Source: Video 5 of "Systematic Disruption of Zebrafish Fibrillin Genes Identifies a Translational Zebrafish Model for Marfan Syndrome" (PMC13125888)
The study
The authors disrupt the three zebrafish fibrillin genes with CRISPR/Cas9, alone and in combination, and examine the heart and blood vessels of embryos, larvae and adults, as possible models for Marfan syndrome.

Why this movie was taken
It is part of a test of vascular integrity. A fluorescent tracer, 500 kDa FITC-dextran (green), was injected into the circulation of embryos at 30 hours postfertilization. This movie is the wild-type control, filmed 1 hour postinjection; companion movies show fbn3 mutants and a later time point (20 hours postinjection). The fish is listed as Tg(globin:GFP), in which erythrocytes are also green, so dextran and red cells share one colour. A single panel shows the caudal vasculature in the tail. No clock, scale bar or label is visible in the frames supplied, and the frame interval is not given. The movie number, and so the genotype, is inferred from the file order and the look of the frames and is not certain.

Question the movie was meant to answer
Where is the green signal in the tail 1 hour after injection, relative to the vessels?

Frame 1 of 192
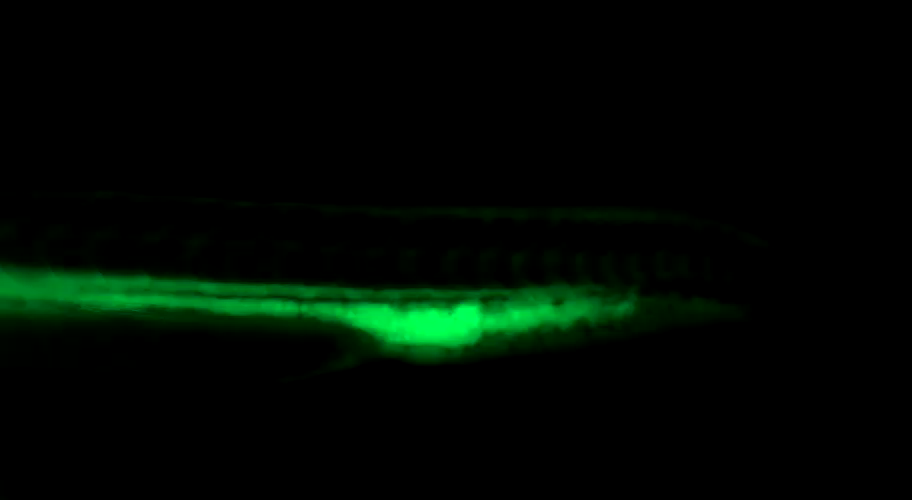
The tail circulation forms a simple loop: the heart drives blood toward the tail tip through the dorsal aorta and its continuation, the caudal artery, and blood returns through the caudal vein beneath, which at this age is partly a branching plexus. Endothelial cells joined by tight and adherens junctions line these vessels. Dextran of 500 kDa is too large to cross an intact lining readily, so it should stay in the plasma. Fibrillins build extracellular microfibrils that support vessel walls, and the experiment asks whether losing fbn3 lets tracer escape; this fish is probably the wild-type baseline.

One hour after injection, the tracer and GFP-positive erythrocytes, which cannot be told apart here, lie mainly along the axial vessels. Two parallel bands with a darker gap fit artery above and vein below. The strongest signal fills a ventral swelling where the caudal vein plexus sits, perhaps from pooled plasma, erythrocytes held in the posterior blood island, or a deposit at the injection site. Most muscle above stays dark, with only faint repeated marks that could be intersegmental vessels or autofluorescence. The weak haze in the ventral tissue could be leaked tracer or out-of-focus glow. A single frame cannot show whether blood is flowing.

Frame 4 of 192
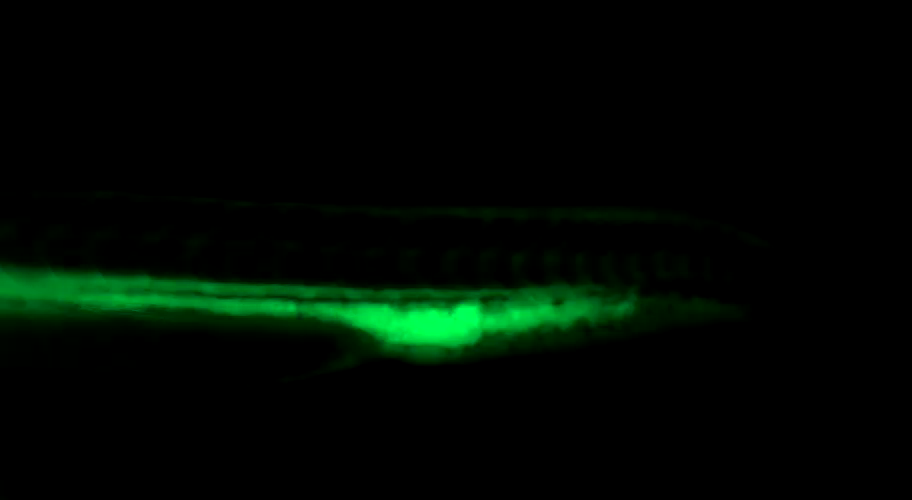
Blood is moving in the caudal vein, which returns it toward the heart. In the lower vessel, just trunkward of the bright ventral swelling, a small bright patch starts on the tail side of a narrow dark notch and ends on the trunk side. It advances in nearly equal steps, by about three quarters of a vessel width in all, which fits an erythrocyte, or a small cluster, carried headward past the notch and supports reading this lower band as the vein. The distance is short, so the pace and any pulse cannot yet be judged. A different cell coming into view or compression could also contribute. The notch itself stays put, so it is more likely a pigment cell over the vessel or a local narrowing than a passing gap in the blood.

In the artery the brighter patches look fixed, and any tailward shift of fainter marks is too small to judge over so few frames. The swelling, the dark muscle and the faint ventral haze are unchanged, so there is no sign of new leakage over this short interval.

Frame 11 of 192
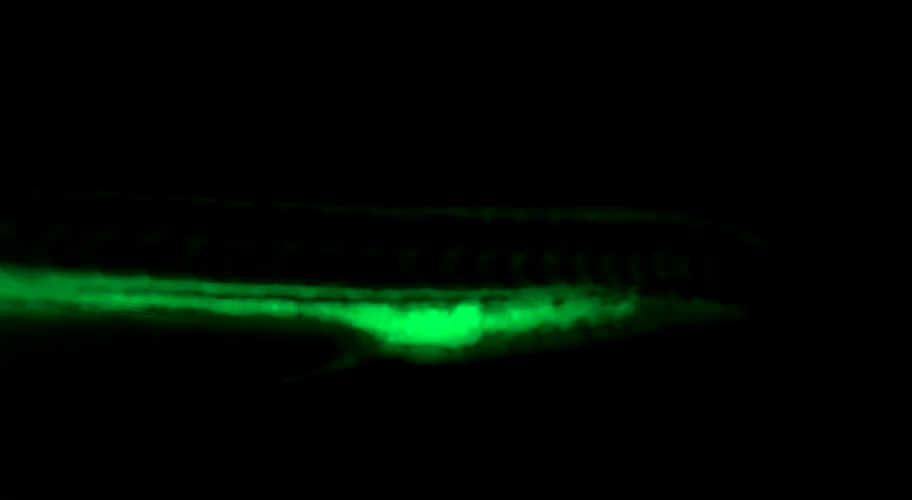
Blood in the caudal vein is moving toward the heart, and the evidence is now firmer. The bright patch just trunkward of the dark notch, probably an erythrocyte or small cluster, moves headward by roughly one vessel width while staying compact, and at least one fainter patch still on the tail side of the notch moves the same way. One object followed along the vessel axis argues against an earlier alternative, that a different cell came into view. The leading patch slows to well under its earlier pace, which could reflect a venous pulse or a change of position across the lumen. The notch stays fixed and so far has not stopped passage, as expected for overlying pigment or a partial narrowing.

In the artery, the more obvious brighter patches hold their positions, so they probably mark uneven wall or overlying tissue. Between them a much fainter mark shifts tailward by about one vessel width. That is the direction expected of arterial supply, although on its own it is weak evidence.

The ventral swelling keeps its outline, and the muscle stays dark, so no new leakage is evident.

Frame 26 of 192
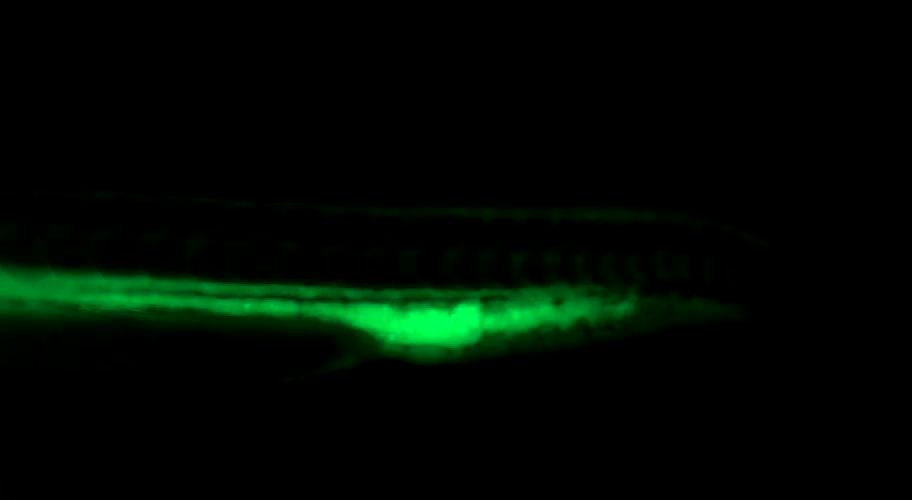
The tail circulation can now be seen running both ways: blood goes tailward in the artery and returns headward in the vein. Faint marks in the artery, probably erythrocytes or small clusters, slide tailward by up to about three vessel widths, passing the brighter arterial patches, which stay fixed. The fixed patches therefore belong to the wall or overlying tissue and say nothing about flow. The arterial marks move slowly at first and quicken sharply near the end, as a heartbeat would drive them.

In the vein, the leading patch advances a little under two vessel widths. A second passes under the notch and gains on it, and a third follows. All share one direction, which favours transport by plasma over cells crawling along the endothelium, and their unequal speeds fit cells at different distances from the wall. Their free passage makes a real obstruction at the notch unlikely. The leading patch holds an even but slower pace than at the start, so a venous pulse remains possible.

The ventral swelling and dark muscle are unchanged, with no visible new leakage.

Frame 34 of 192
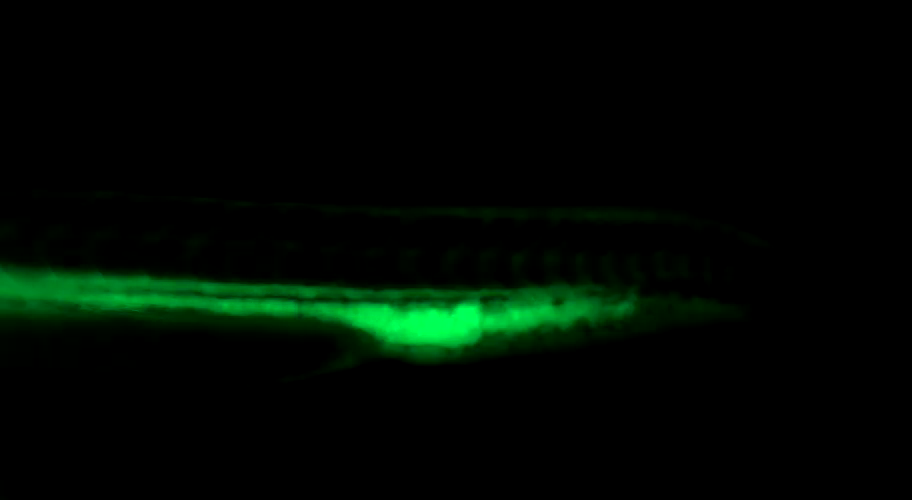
Arterial blood surges tailward while venous blood speeds up on its way back to the heart. Faint marks in the artery, probably erythrocytes or small clusters, cover roughly two to three vessel widths. They move fastest early and ease off later, the pattern expected when a heartbeat pushes blood out and the push then fades.

In the vein, the leading bright patch advances about one and a half vessel widths, at half again its previous pace. The second and third patches also continue headward through the broad bright stretch just trunkward of the notch. They dim as they go, perhaps because cells turn, loosen from a cluster or change depth, with compression adding blur. Because three patches advance together, the quickening is more likely a change in flow than one cell drifting to a faster part of the lumen, and it makes a damped venous pulse more likely than steady drainage.

Throughout, the moving marks stay within the outlines of the two vessels. The ventral swelling, its haze and the dark muscle are unchanged, so no new dextran escape is visible.

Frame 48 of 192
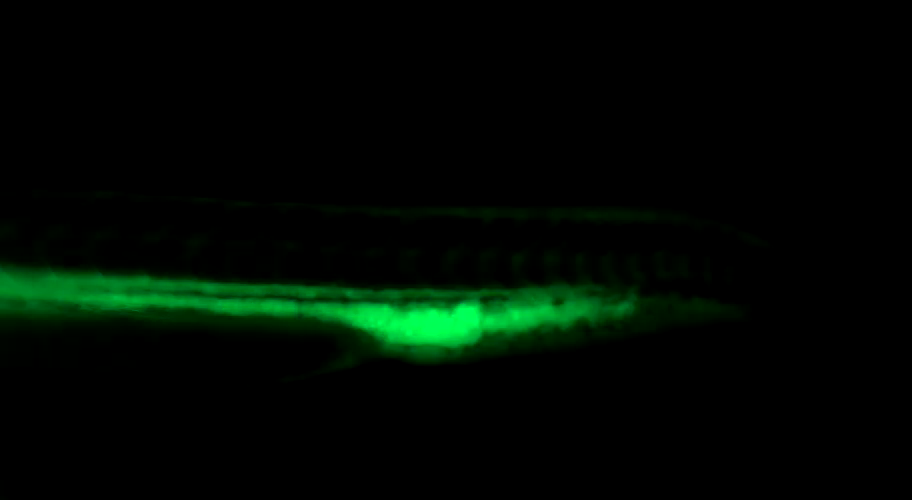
Blood at the headward end of the ventral swelling drains into the caudal vein. Where the swelling narrows toward the vein, a group of small bright grains, probably erythrocytes or little clusters, moves headward together by about one vessel width. Another grain follows along the floor of the swelling. They travel much more slowly than the leading patch beyond the notch, which advances nearly three vessel widths in the same time. That is what a wide channel feeding a narrower one should produce, since the same flow spreads over a larger cross-section.

This part of the swelling is therefore a perfused space connected to the vein, which argues against a wholly static injection deposit. The core is too bright to reveal individual cells, so trapped erythrocytes, stagnant plasma or dextran held by the wall could still fill it.

In the artery, faint marks keep moving tailward past the fixed patches, slower now than in the earlier surge, so the pulse appears to be in its slack phase. The swelling keeps its outline, and neither the dark muscle nor the ventral haze brightens, so no new escape of dextran is visible.

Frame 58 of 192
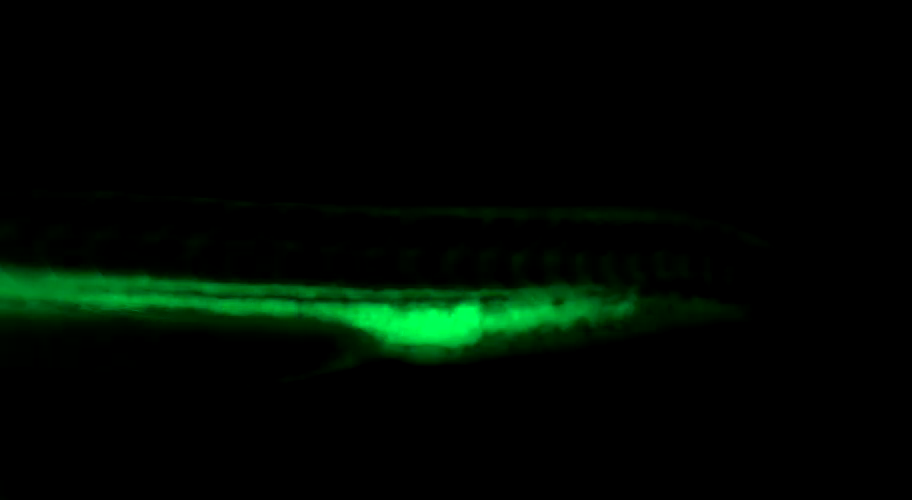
Arterial blood surges tailward again, and the link from artery to vein begins to show. The faint arterial marks, probably erythrocytes or small clusters, cover about two to three vessel widths and are fastest around the middle of this stretch, roughly 27 frames after the previous surge. That regular return is most simply a heartbeat. Toward the trunk, a dark mark also moves tailward in the artery, probably unlabelled cells displacing bright plasma.

Where the artery reaches the tail-side end of the ventral swelling, bright marks appear just beneath it and run back headward along the upper edge of the swelling. Arterial blood therefore probably turns directly into this venous space. At its far end, the grains at the neck continue to creep into the caudal vein, and the leading patch, now well beyond the notch, advances a little over one vessel width. It slows and then recovers, so the venous pace is not constant.

The brighter fixed patches in the artery still only flicker. The swelling and headward vessel margins are unchanged, and the muscle stays dark, so the dextran shows no visible new escape.

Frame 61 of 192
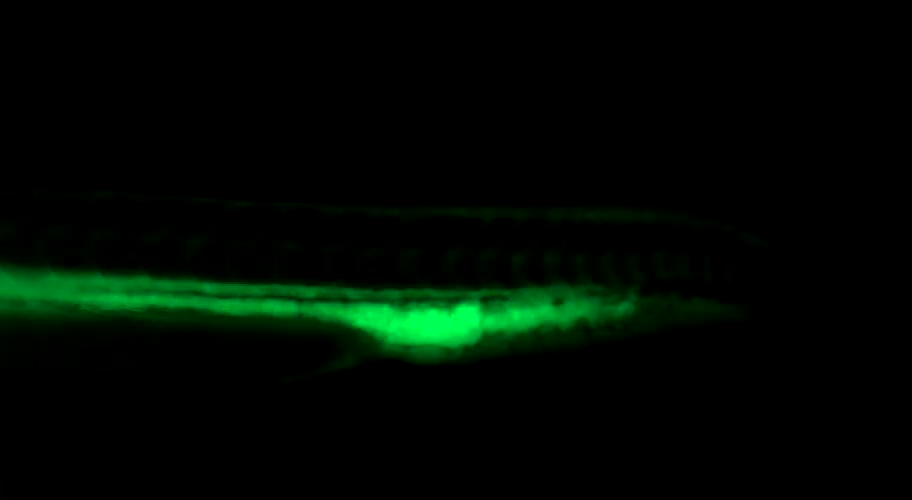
Blood continues around the tail loop even over these few frames. In the trunkward caudal vein, the leading bright patch, probably an erythrocyte or small cluster, moves headward by about two thirds of a vessel width, faster than during its recent slow phase. The direction and distance match its earlier path, so this is continued drainage and not just flicker. In the artery, a bright mark and the dark mark nearer the trunk both move tailward, the dark one by about one vessel width. Opposite movement in the two vessels rules out a drift of the whole tail.

The venous patch quickens just after the arterial surge. This would fit a heartbeat reaching the vein in weakened and delayed form, but so short an interval cannot establish a delay.

The brighter arterial patches alongside change texture but stay in place, as features of the wall or overlying tissue would. The vessel margins, the ventral swelling and its haze, and the dark muscle are unchanged. The tracer therefore shows no visible new escape, although so brief an interval would not reveal a slow leak.

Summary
In the tail circulation, blood arrives through the caudal artery and returns headward through the caudal vein and its plexus. An intact endothelium should hold 500 kDa dextran in the plasma. One hour after injection, tracer and GFP-positive erythrocytes, indistinguishable here, lay mainly along these vessels, brightest in a ventral swelling at the plexus. No clock is shown, so times are frame numbers.

Both vessels carried blood. From frames 1 to 61 a bright patch, probably an erythrocyte or small cluster, moved headward along the vein, with others behind it. Fainter marks moved tailward in the artery, clearly by frame 26, past brighter patches that stayed fixed. Arterial speed rose near frames 28 and 55, which suggests a pulse. Grains drained from the swelling into the vein by frame 48, and marks turned from the artery into the swelling by frame 58. Later, a dark mark ran down the artery, reached its visible end near frame 150 and entered the swelling, while a bright clump in the plexus nearer the tail tip crept headward. Through frame 192 the vessel margins, haze and dark muscle did not visibly change.

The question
Most signal lies within the outlines of the caudal artery and vein, with the brightest part in the ventral swelling, probably the vein plexus. The muscle above stays dark apart from faint segmental marks. The distribution does not spread during the movie. Cells moving in opposite directions in the two bands show that both are perfused lumens, and the path of moving marks makes the swelling part of the loop.

Faint haze below the swelling and toward the tail tip could be leaked tracer or out-of-focus glow beside a saturated core. Two companion movies, probably fbn3 mutants, show more extensive, patchy signal in the ventral tissue, so this tail looks comparatively tight. Dextran and erythrocytes share a signal, no endothelial marker defines the wall, and all genotypes are inferred. Major leakage looks unlikely, but slight leakage cannot be excluded, and the movie is too short to show a slow one.

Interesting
First, the swelling stays very bright although blood passes through it. Slow flow in a wide space may concentrate erythrocytes there, or the venous wall may be retaining dextran. Scavenger endothelial cells and macrophages of the zebrafish caudal vein are known to take up circulating particles [PMC9665412], and a companion movie, perhaps the later wild type, shows bright stationary dots in this region. My confidence is low for this early time. Red dextran with GFP erythrocytes, plus an endothelial reporter imaged confocally, would separate these.

Second, flow pulses. Arterial marks surge and slacken over roughly 27 frames, and the leading venous patch varies nearly twofold in speed, so the plexus may damp the heartbeat without abolishing it. I am sure of the directions, fairly sure of the arterial pulse and less sure of the venous one. Filming heart, artery and vein together at a known frame rate would test this.

Third, segmental marks in the muscle stay far fainter than the axial vessels and show no movement. Intersegmental vessels may be poorly perfused at this age, or the marks may be muscle autofluorescence. My confidence is low. An endothelial reporter and uninjected, non-transgenic siblings would distinguish them.

